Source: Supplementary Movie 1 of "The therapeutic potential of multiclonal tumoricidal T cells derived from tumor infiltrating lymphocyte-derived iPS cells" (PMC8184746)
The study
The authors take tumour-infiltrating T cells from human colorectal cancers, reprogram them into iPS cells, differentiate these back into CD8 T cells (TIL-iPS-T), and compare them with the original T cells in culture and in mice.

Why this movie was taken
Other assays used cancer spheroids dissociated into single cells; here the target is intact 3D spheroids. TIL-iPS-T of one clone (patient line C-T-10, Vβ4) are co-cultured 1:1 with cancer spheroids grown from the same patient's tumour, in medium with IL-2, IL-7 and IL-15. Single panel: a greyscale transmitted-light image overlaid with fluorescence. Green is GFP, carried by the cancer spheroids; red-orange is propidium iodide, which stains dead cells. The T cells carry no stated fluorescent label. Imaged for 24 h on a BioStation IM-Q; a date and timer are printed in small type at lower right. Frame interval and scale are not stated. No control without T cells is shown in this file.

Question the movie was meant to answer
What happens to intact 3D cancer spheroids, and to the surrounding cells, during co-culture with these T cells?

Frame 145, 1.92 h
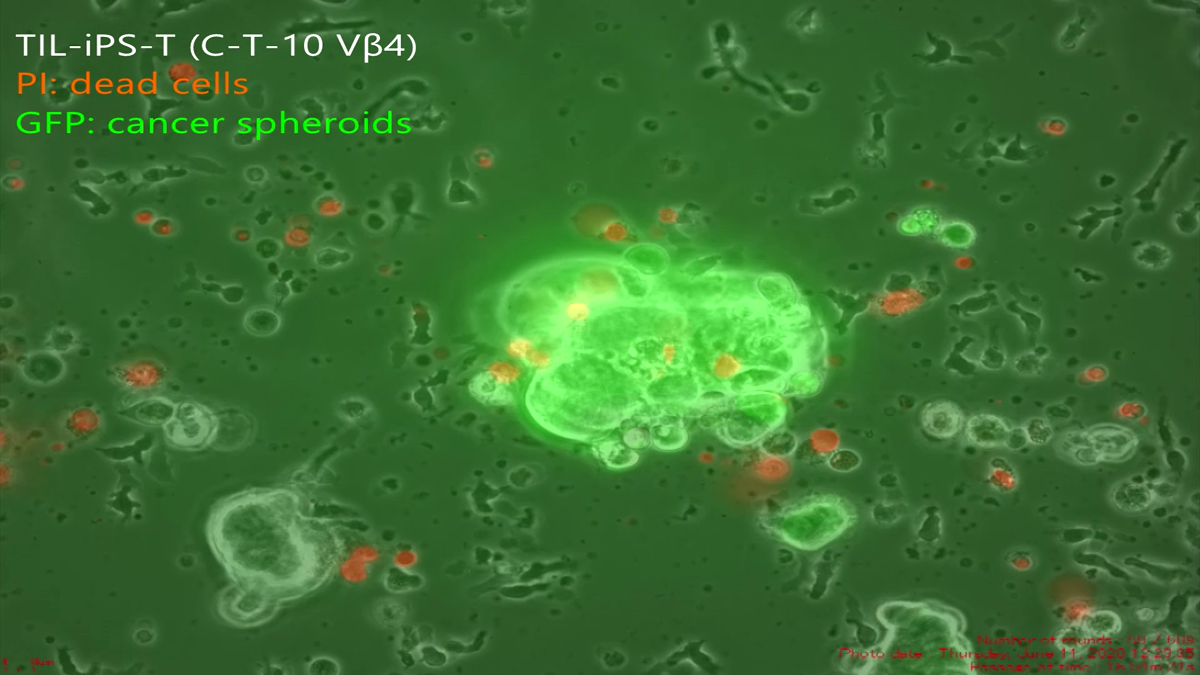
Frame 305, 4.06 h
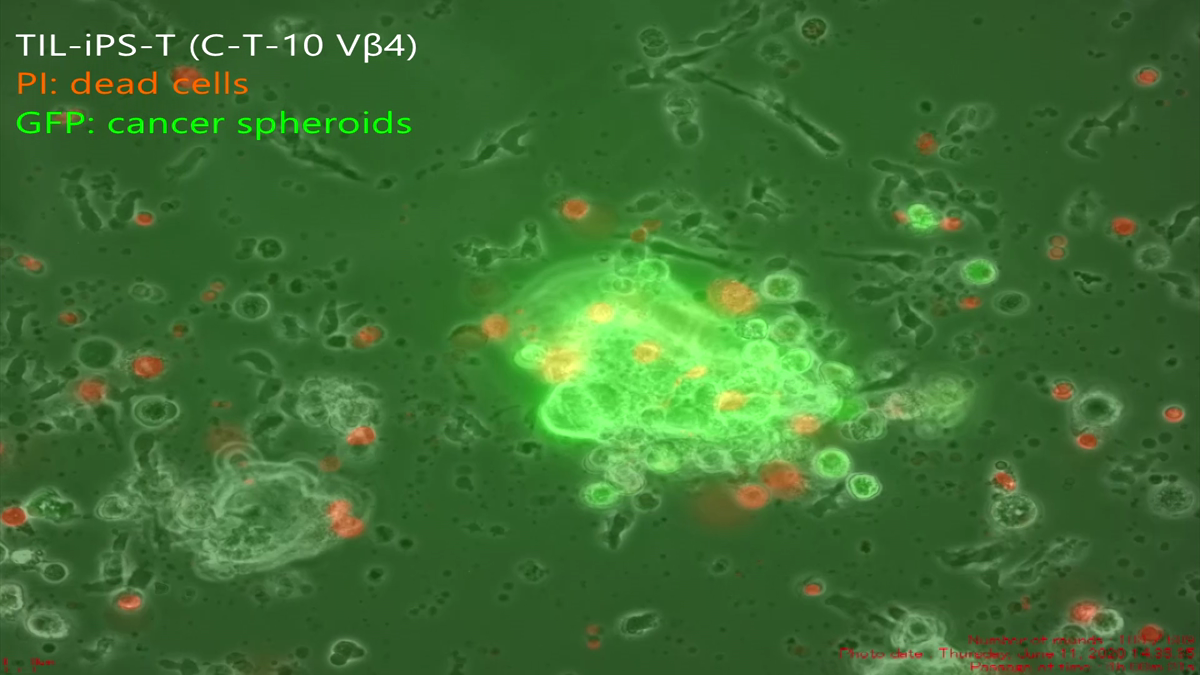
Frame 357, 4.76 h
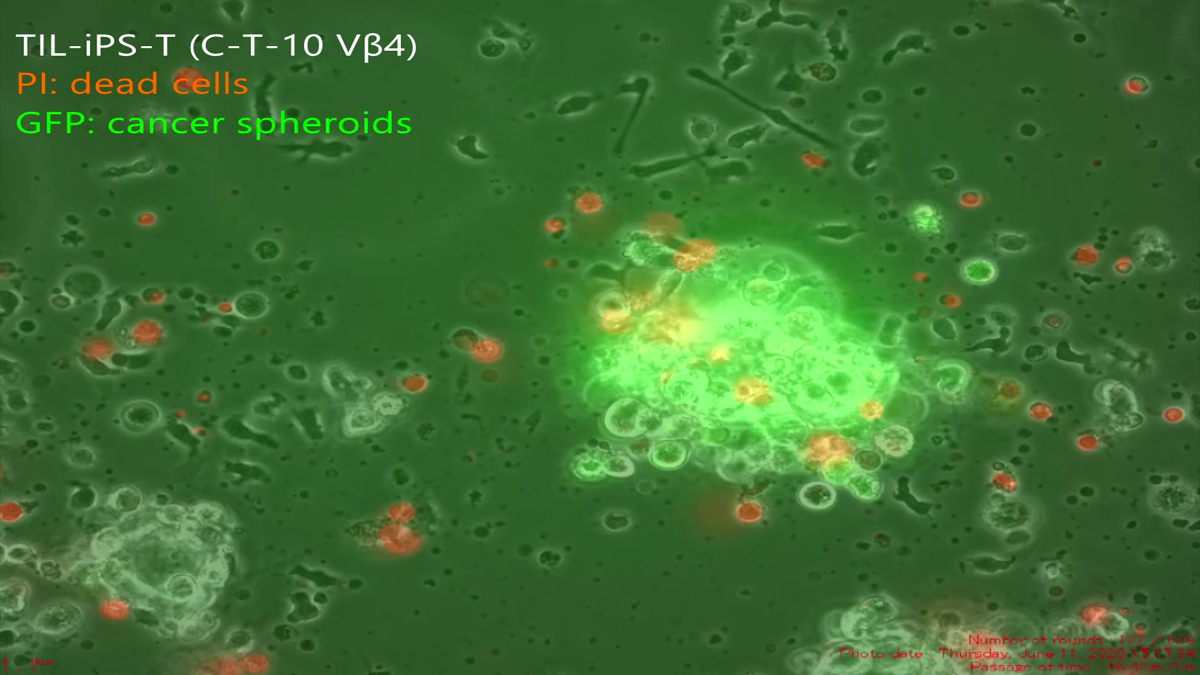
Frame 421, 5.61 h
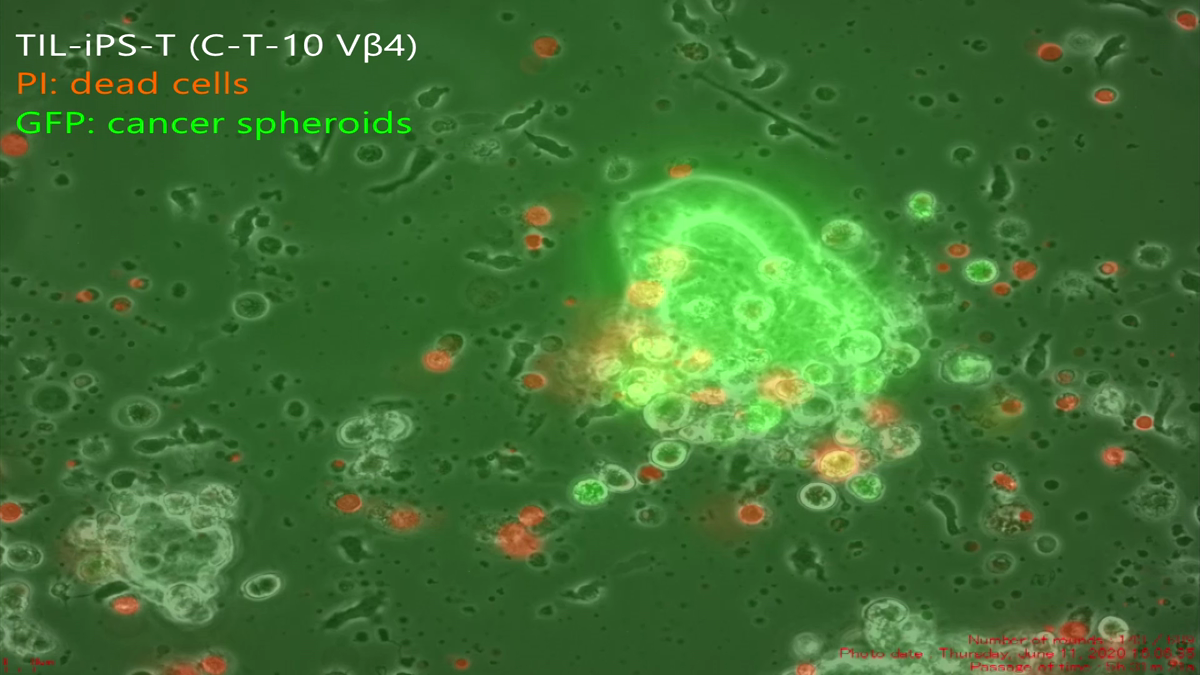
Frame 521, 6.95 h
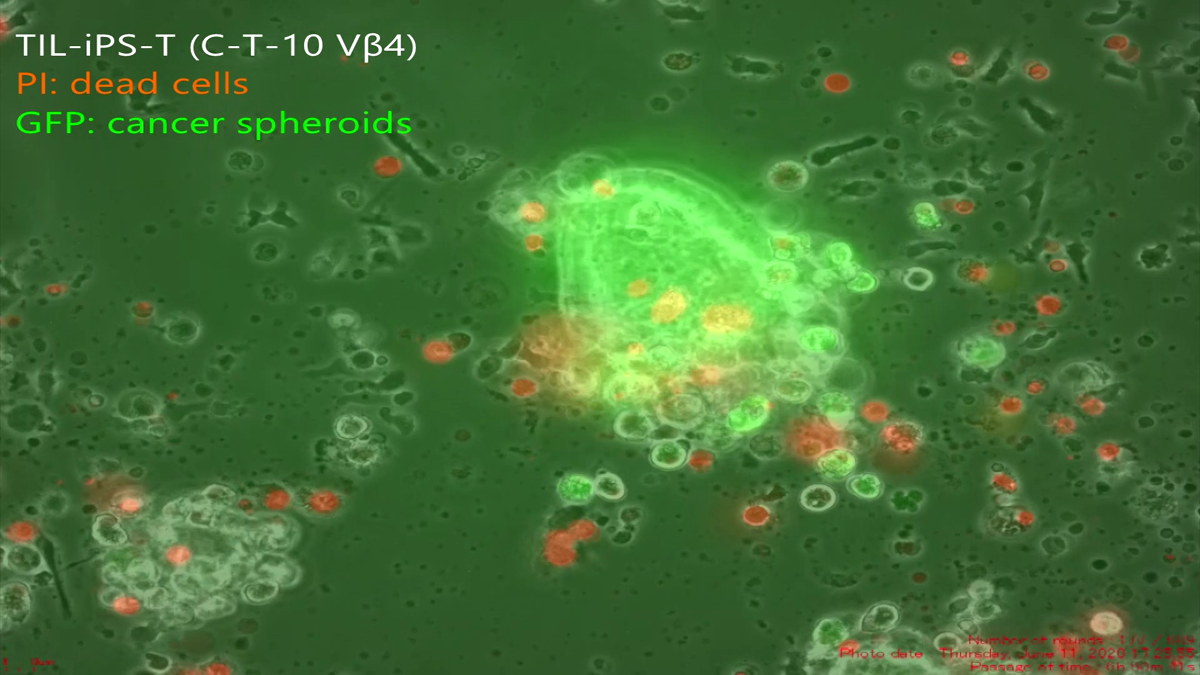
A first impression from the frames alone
Cancer cells separate and round up hours before most of them admit PI. In the frames, rounded cells bulge from the margin by 1.4-1.9 h and form a wide fringe by 4-5 h. Many stay GFP-positive and PI-negative, and near-continuous PI in this tissue appears only around 13-14 h. Granzyme and caspase cleavage of junction proteins, and additive sublethal hits, are known from other work. Which of these acts here is inference. The long gap means dispersal and killing may be separable outputs of the T cells, and an early PI count would miss most of the damage.

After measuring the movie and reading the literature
Attacked tumour clumps crumble hours before dye entry
In one movie of regenerated T cells with clumps of a patient's tumour, the clumps break into round cells hours before most of the mass takes up a dead-cell dye, and the two loose cells followed to the end took it up about 6 and 15 hours after coming apart.

What cannot be tested comes first: there is no well without T cells, no caspase or junction marker, and no second movie. Cause is therefore inference.

What is seen: all four aggregates in the field lose their smooth outline before most of their area takes up the dead-cell dye (measured in two, judged by eye in two). The large spheroid bears round cells by 1.3 h and a fringe by 3.3-4.7 h, when about a fifth of its area is dye-positive. Half is reached near 9.5-10 h and 84% at 13.3 h. So the reader's 13-14 h holds for near-continuous dye, but the rise is gradual. The lower-left spheroid is the cleanest case: smooth at 3.9 h, a heap of round cells at 4.7 h with 5% dye-positive area, about 60% only at 14 h.

The reader suggested that dispersal and killing may be separable. The one aggregate where separation could be resolved points the other way. A small GFP-positive cluster touched by T cells blebs all over at 2.1-2.2 h and opens into separate blebbing cells by about 2.3 h. Blebbing is typical of apoptosis (established knowledge). One daughter, followed to freedom at 3.3 h, ballooned, lost GFP and took up dye in a condensed body at 16.6-17.1 h. A second shed cell did the same at 11.1-11.4 h, about 6 h after standing clear. I infer that falling apart is an early sign of dying and that the dye marks its last step. The warning that early dye counts miss damage stands.

What went against this: only 2 of 6 seeded cells were followed to an end; three were lost while dye-low and one was dye-positive by 5.0 h. A cell on the large spheroid rounded smoothly, without visible blebs, for over an hour. Both followed cells carried a faint red area for hours, so a slight early leak is possible. The two lower spheroids frayed at about the same time, which a shared medium effect could also give. Focus cycles about every 2.4 h.

The paper says only that T cells 'collapsed' the spheroids; its killing curves are luminescence endpoints on dissociated cells. Apoptosis followed by secondary necrosis after T-cell contact is known in single leukaemia cells, delayed killing in melanoma, and organoid disintegration over days. What remains is a clear example, in intact tumour spheroids, of a known sequence.

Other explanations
1. Dispersal separable from killing (junction cleavage, sublethal hits, or T cells prising apart viable cells). FOR: smooth rounding without visible blebs in part of the large spheroid; hours of low PI. AGAINST: blebbing at separation in the 1 aggregate that could be resolved; 2 of 2 cells followed to an end died. No recovery was noticed, but this was not scored. About 20%.

2. Spontaneous fraying (medium, cytokines, phototoxicity) without T cells. FOR: no control; loose round cells at frame 1; the two lower spheroids fray at about the same time. AGAINST: the upper aggregates fray 1-3 h earlier; T cells touch the small cluster and the lower-left spheroid before collapse. About 8%.

3. Anoikis: detachment first, death from lost contact. FOR: long lag; smooth rounding. AGAINST: blebbing precedes or accompanies separation in the small cluster. About 5%.

4. Artefact (focus, mistaken T cells, slow dye). FOR: focus cycle, unlabelled T cells, faint early red in both followed cells. AGAINST: lasting change in 4 aggregates, GFP+ shed cells, bright PI in other cells from frame 1. About 2% as a full explanation.

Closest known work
Nearest: PMC9043813 (opened by keyword): human CD8 T cells and NALM6 targets with a caspase FRET reporter; apoptosis, then secondary necrosis with sudden fluorescence loss and swelling. Same order of events; single leukaemia cells, no detachment in passages read. What is left as new: the same sequence in a cohesive patient-derived 3D tumour, with loss of cohesion preceding dye entry by hours.

PMC8410835 (opened by keyword): additive CTL hits in 3D collagen; 1-2 h between last perforin event and death in B16F10. Delayed killing; lag much shorter than seen here and no spheroid separation in passages read.

PMC4011687 (opened by keyword): CTL on keratinocytes, caspase-3 dye then blebbing; monolayer.

PMC9381772 (opened by keyword): T cells partially disintegrate cholangiocarcinoma organoids with caspase 3/7 signal over days and organoid-only controls; imaged every 6 h, no detachment-to-lysis timing found.

PMC8771540 (opened by keyword, only methods passages returned): colon cancer organoids with T-cell engagers, live imaging and caspase 3 per abstract; its results were not checked, so it may already show this.

PMC11763756, PMC12616246, PMC6463631, PMC12520373: search results only.

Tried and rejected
Hough circle counting of round cells by PI state: overlays showed it also marked debris, T cells and texture; dropped. Template tracking of six shed cells: several tracks jumped to neighbours; replaced by hand-anchored traces for two cells, the other four left incomplete. High-pass texture as a fraying index: dominated by a focus cycle of about 2.4 h. Green area as spheroid size: confounded by overlap with PI colour. Literature search for T-cell-driven junction cleavage: no matching paper.

